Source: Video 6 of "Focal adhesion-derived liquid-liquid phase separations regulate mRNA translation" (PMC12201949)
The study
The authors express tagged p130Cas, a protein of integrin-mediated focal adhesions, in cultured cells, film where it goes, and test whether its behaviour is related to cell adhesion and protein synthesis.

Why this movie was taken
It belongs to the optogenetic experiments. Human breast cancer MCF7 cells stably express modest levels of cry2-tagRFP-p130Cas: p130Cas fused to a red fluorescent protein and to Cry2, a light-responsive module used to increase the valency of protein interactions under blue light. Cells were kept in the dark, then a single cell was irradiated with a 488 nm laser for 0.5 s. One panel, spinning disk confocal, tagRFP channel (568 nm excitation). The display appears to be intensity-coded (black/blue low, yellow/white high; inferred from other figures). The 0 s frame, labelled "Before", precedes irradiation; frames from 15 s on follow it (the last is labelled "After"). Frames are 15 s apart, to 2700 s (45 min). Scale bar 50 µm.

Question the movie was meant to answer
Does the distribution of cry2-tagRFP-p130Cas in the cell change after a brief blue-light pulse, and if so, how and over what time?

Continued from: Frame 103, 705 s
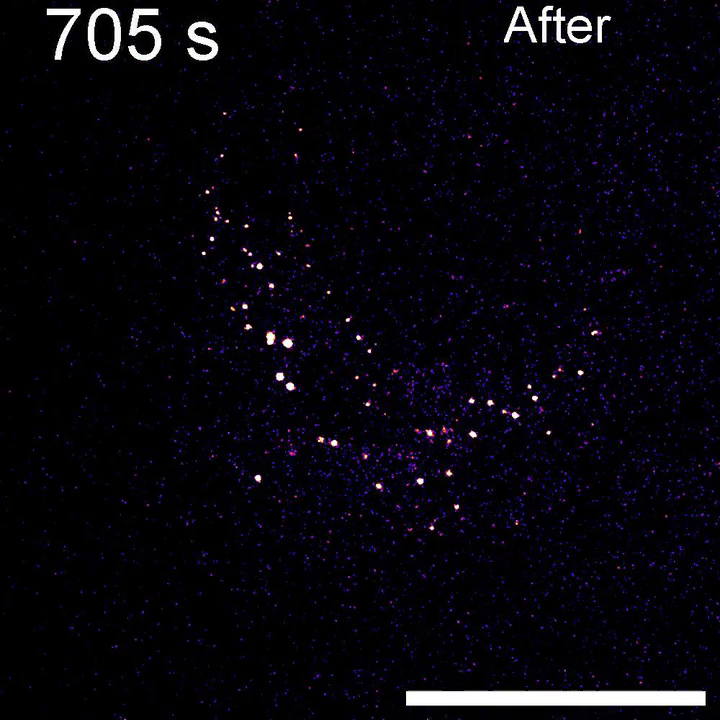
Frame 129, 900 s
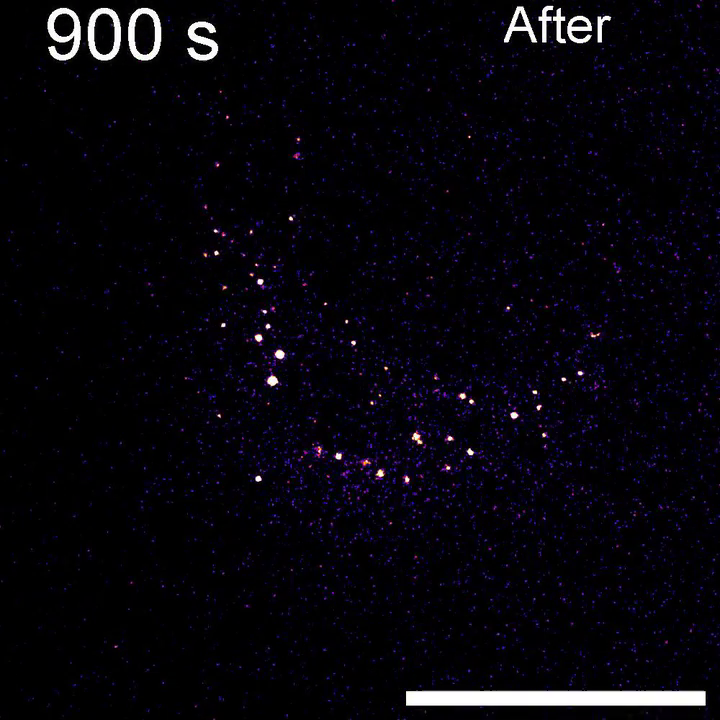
P130Cas clusters are still condensed at 15 min and can still merge, and the cell gives one of its clearest fusion sequences. The two left-central clusters stay distinct through 795 s, touch by 825 s, form one elongated body at 840 s, and are a single round cluster by 855 s, which persists at 900 s. The product, about 2.4 µm² in area against 1.8 µm² for each partner, is larger than either one. This corrects my reading of that pair as resisting merger. Contact followed by rounding within about 30 s suits a liquid-like assembly, and the lasting gain in size makes loss of one partner in depth unlikely, although saturated signal prevents checking whether their p130Cas content adds up.

The two-lobed body beside the large upper-left cluster is a single compact cluster from 735 s, which could be fusion or loss of a lobe.

Small clusters near the lower margin disappear after about 795 s, through dissolution or focal drift. The lower-left margin cluster and one on the right barely move, consistent with anchorage. With a half-life near 5.5 min, about 15% of Cry2 would remain active, and somewhat under a quarter of the clusters remain, so the decline still runs only slightly behind Cry2. The large survivors may have extra support, but the numbers do not demand it.

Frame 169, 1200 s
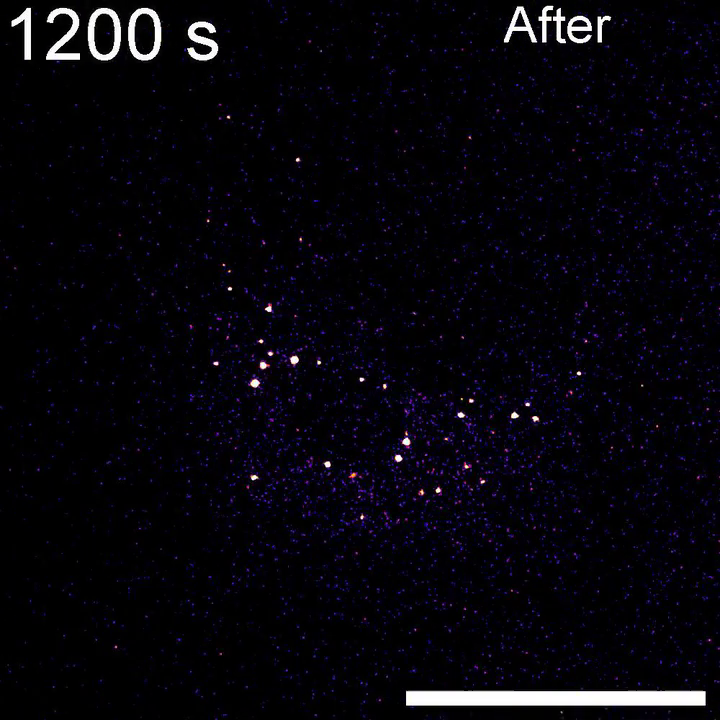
P130Cas clusters keep thinning out, yet the largest survive to 20 min. About a sixth of the early clusters remain, while about 8% of Cry2 would still be active if its half-life is near 5.5 min. Cluster number has halved every 6–7 min since the peak, so most of the loss resembles Cry2 reversion with some lag. Other stabilising interactions could supply that lag, but slow Cry2 disassembly would do as well. Losses fall mainly on small puncta in the upper-left and right parts of the cell, as expected if weakly held clusters dissolve first; focal drift could add to this. The signal dispersed through the cytoplasm stays as strong as before the pulse. The largest lower cluster of the upper-left group looks slightly smaller, hinting at slow loss, but saturation and depth obscure it.

Coarsening has slowed. The three upper-left clusters rearrange, at times only 2–3 µm apart, without merging, and two central clusters and a lower-interior pair stay distinct at similar spacing from 1050 s. Cytoskeleton or organelles probably hold neighbours apart, so proximity alone is not enough. The lower-left margin cluster and one on the right barely move.

The cell itself is beginning to move. The concave edge pulls in by about 2 µm, and the cytoplasmic signal extends about 3 µm further on the convex side, while the upper arm narrows to thin strands dotted with puncta, probably retraction fibres.

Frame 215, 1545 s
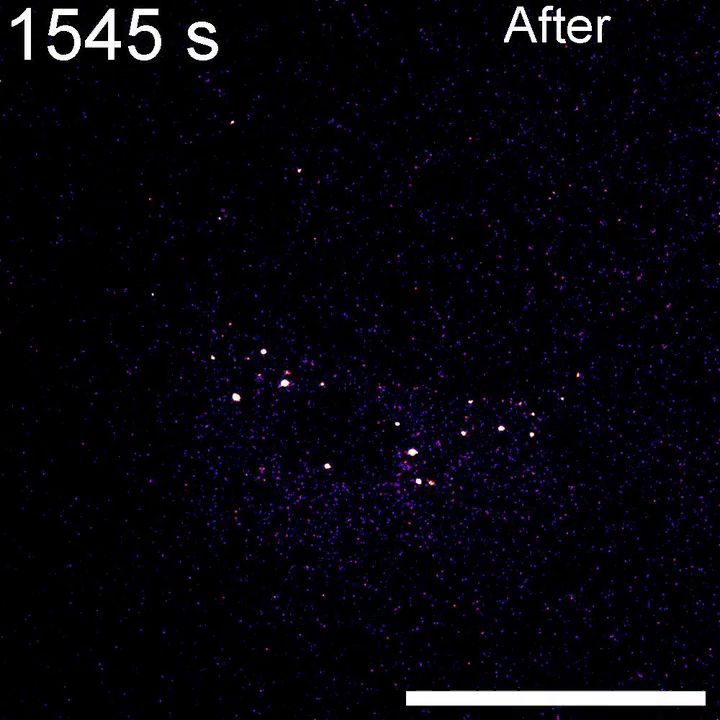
P130Cas clusters keep disappearing, by dimming rather than by merging. Of the two central clusters, the smaller comes within about 2.5 µm of its neighbour at 1260 s and is gone at 1275 s, while the larger does not grow, so dissolution or movement out of plane fits better than fusion. The middle of the three upper-left clusters fades over about 45 s from 1425 s while still some 3 µm from its nearest neighbour, with no contact seen. The lower-interior pair repeatedly nears contact yet stays distinct. Coarsening by fusion, so evident earlier, has therefore largely stopped; with fewer clusters, encounters are rarer, and older clusters may also have become less fluid.

The cell is now shifting toward its convex side. The cytoplasmic signal on that side advances about 4 µm while the concave edge recedes by a micrometre or more, and clusters in the upper arm are swept toward the cell body: one moves steadily about 7 µm at just over 1 µm/min, while one in the lower interior barely moves. Particles off the cell stay put, so the stage is still; retraction of the arm or cortical flow probably carries these clusters.

The lower-left margin cluster is ragged and fading by 1260–1275 s, so apparent anchorage did not guarantee persistence; the right-hand one remains. With about 4% of Cry2 predicted active, the surviving clusters, about an eighth of the early number, are probably held by slow Cry2 disassembly, other interactions or aggregation.

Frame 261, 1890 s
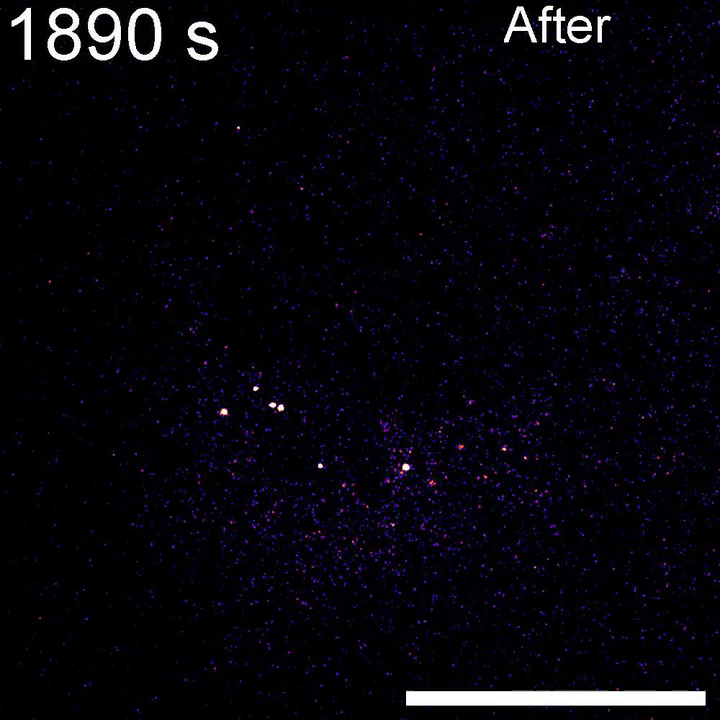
P130Cas clusters dwindle to about half a dozen bright ones by 31.5 min, but the survivors are still compact. Of the lower-interior pair, both members dim by 1710 s and only a faint, ragged body remains, so loss, not merger, ended that pairing. Dissolution is likely for some clusters, but depth matters too: bright clusters below the centre appear and vanish within about a minute, as expected if they cross the focal plane.

In the upper-left group, a small satellite beside one large cluster gives way to two similar-sized touching clusters at 1890 s. This could be splitting, transfer or a partner returning to focus.

Clusters continue to be carried along as the cell moves toward its convex side. The nucleus shifts about 3 µm that way and the convex-side cytoplasm advances 2–3 µm, while the uppermost cluster moves about 6 µm and right-hand ones about 3 µm; the isolated lower-interior one shifts only about 1 µm. Faster movement of clusters near the former arm suggests that rear retraction or cortical flow adds to the movement of the cell as a whole. With about 2% of Cry2 predicted active, slow Cry2 disassembly, other interactions or aggregation probably hold the survivors together.

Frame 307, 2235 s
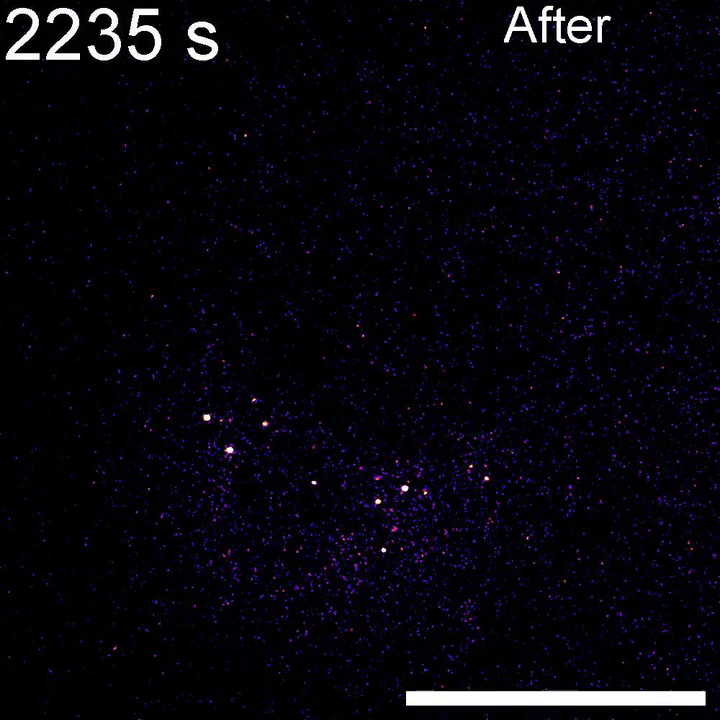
P130Cas clusters no longer decline clearly: a handful stay compact at about 37 min, with neighbours meeting and parting. About 1% of Cry2 would remain active on a 5.5 min half-life, so slow Cry2 disassembly, other interactions or aggregation probably hold them together.

The central cluster has a touching partner at 1950 s, but the two are about 2 µm apart by 1995 s and 5–6 µm apart by 2115 s. The touching upper-left pair also separates by 1995 s, and one member probably travels roughly 10 µm toward the cell body, dimming around 2055 s. These separations favour transient contact over fusion, perhaps because older clusters have become less liquid-like or are carried apart.

A bright cluster appears below the centre only at 2235 s, probably entering the focal plane rather than newly assembling.

The whole cell moves more quickly now: nucleus, convex-side cytoplasm and concave edge each shift by about 5–7 µm in the same direction, roughly 1 µm/min. A particle off the cell stays within about 0.3 µm, so this is cell movement, not stage drift. A punctum on the track of the withdrawn upper arm shifts nearly 2 µm with it, probably dragged on a retraction fibre.

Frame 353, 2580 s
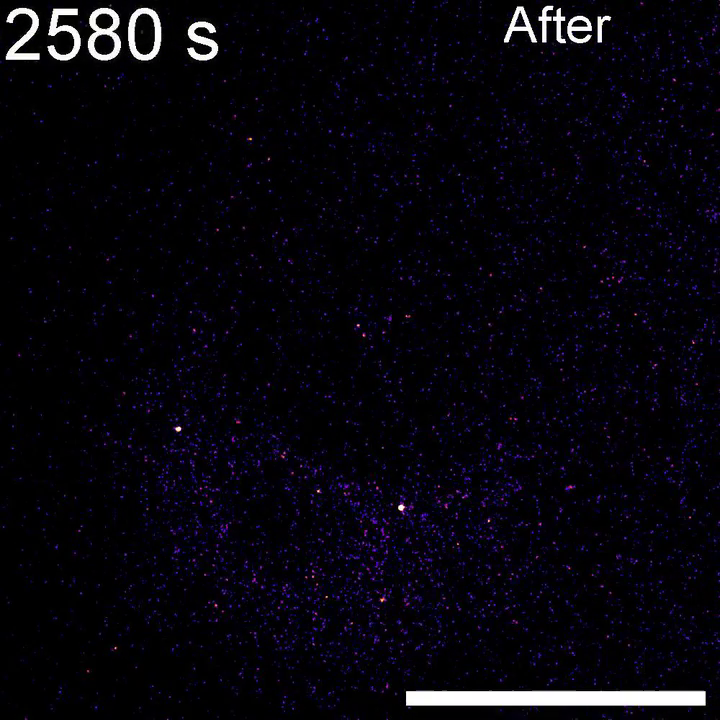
P130Cas clusters decline again by 43 min, from about half a dozen bright ones to two, so my view that the decline had ended was premature. The central cluster's smaller neighbour dims between 2340 and 2460 s while still about 3 µm away, and is no longer distinct by 2520 s. The central cluster shows no visible gain, so gradual dissolution or movement out of plane fits better than fusion. One large upper-left cluster is still bright at 2520 s and absent by 2535 s, a drop abrupt enough to favour depth or rapid break-up. Its outer companion is the survivor there, having drifted nearly 5 µm outward since 2235 s.

The cell keeps moving toward its convex side, by about another 4–5 µm. Movement and changing cell height could both carry clusters out of the focal plane.

The cell now shows fewer bright puncta than it did in the dark. Reversal of light-induced clustering alone would leave that baseline intact, so focal change or loss of pre-existing assemblies must contribute. Bleaching is a weaker explanation, because the p130Cas signal dispersed through the cytoplasm has not dimmed. The compact central cluster still shows that some p130Cas assembly persists long after Cry2 should have reverted.

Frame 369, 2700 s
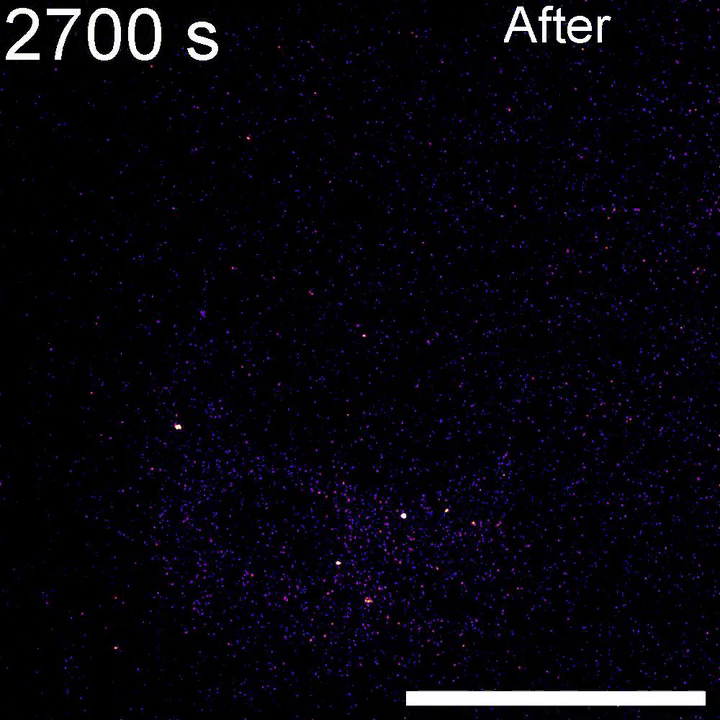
Three compact p130Cas clusters remain at 45 min, so most of the light-induced condensation has gone but not all. The central and upper-left clusters both persist. The central one drifts about 1.5 µm and looks slightly smaller by 2670 s, which hints at slow loss, though a focal shift could do the same.

A third cluster, about 14 µm from the central one, is first clear at 2610 s and then holds its place through 2700 s. Such abrupt arrival suits entry into the focal plane better than new assembly, so the count of two in my last note probably underestimated the survivors. A nearby lower cluster brightens at 2595 s and later returns only as a ragged, dimmer body, also consistent with movement in depth.

Overall, p130Cas clusters within 15 s of the pulse, some clusters then merge, and their number roughly halves every 6–7 min while the dispersed signal recovers. Fast assembly, slow loss and a refilled cytosol fit a largely reversible response that runs close to the expected pace of Cry2 reversion. Depth changes contribute to the decline as the cell moves, and a smaller part may be bleaching. Whether p130Cas's own interactions, aggregation or residual Cry2 contacts hold the few survivors still needs controls.

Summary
P130Cas is a multivalent integrin-adhesion scaffold, and Cry2 raises its valency under blue light. In the dark, this MCF7 cell already held a few dozen p130Cas puncta. Within 15 s of the pulse, puncta rose about 2.5-fold across the cytoplasm and along the convex margin, too fast for protein synthesis, so existing protein probably condensed. Number peaked at about 200 by 30–45 s and stayed near that for two minutes.

Clusters then declined steadily, their number halving every 6–7 min: about 115 at 375 s, 60 at 705 s, 35 at 1200 s, half a dozen bright ones near 1890 s and three at 2700 s. Until about 15 min some merged (150–180, 240–270, 450–465, 795–855 s): partners touched or closed in and were replaced by one larger cluster, as liquid-like fusion would produce. Later contacts mostly parted, and neighbours faded without merging. Cry2 multimers decay with a half-life near 5.5 min (PMC8203837), so most of the loss could follow Cry2 with some lag; the few late survivors may be held by other interactions, aggregation or slow disassembly. From about 15–20 min the whole cell moved toward its convex side.

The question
Yes: the distribution changes. The movie clearly shows rapid clustering of cry2-tagRFP-p130Cas (0 versus 15 s, still evident at 120 s) and its decline over tens of minutes (375, 1200 and 2700 s). It answers only partly how this happens. Fusion is well supported in a few cases, where the product was larger than either partner, but saturated signal in one plane leaves it short of proof. The decline mixes dissolution with focal change; fewer puncta remain at 2700 s than in the dark, so reversal to baseline is not the whole story. One cell, without Cry2-tagRFP or unilluminated controls, cannot show that p130Cas drives clustering. In other cells mCherry-Cry2 alone stays largely diffuse (PMC13604679), and in this paper's Video 2 EGFP-p130Cas without Cry2 forms droplets that touch, round up within minutes and persist, so a p130Cas contribution is plausible. The movie does not address adhesion or protein synthesis.

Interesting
1. The dispersed p130Cas pool partly empties and refills. Signal between clusters falls by roughly 10–15% by 45–75 s, regains its dark level by about 6–7 min and stays there to the end. Clusters probably draw from and return protein to the cytosol, and bleaching is unlikely to be the main cause of their loss. Moderate confidence, since a change in focal height could also brighten the cytoplasm. Test: unsaturated z-stacks, total intensity and repeat pulses.

2. The cell translocates. The concave rear recedes by about 15–20 µm, the nucleus and convex side advance by 20–25 µm, and the upper arm empties, leaving puncta on its track. A particle off the cell stays put, so the stage did not drift. Clustering might weaken rear adhesion; spontaneous migration or phototoxicity could also explain it. Movement: confident; cause: unknown. Test: membrane and paxillin markers, with Cry2-tagRFP and unilluminated controls.

3. Small marginal puncta go before interior clusters: about 50 at 30–60 s, 20 at 360 s and almost none at 705 s, when interior puncta are still at about half. This may reflect size, as small Cry2 clusters in other cells dissociate within 10 min while large ones can last an hour (PMC5601944), or different binding partners, or a rise of the focal plane. High confidence in the order, low in the cause. Test: FRAP, z-stacks, adhesion markers and phosphorylation-deficient p130Cas.

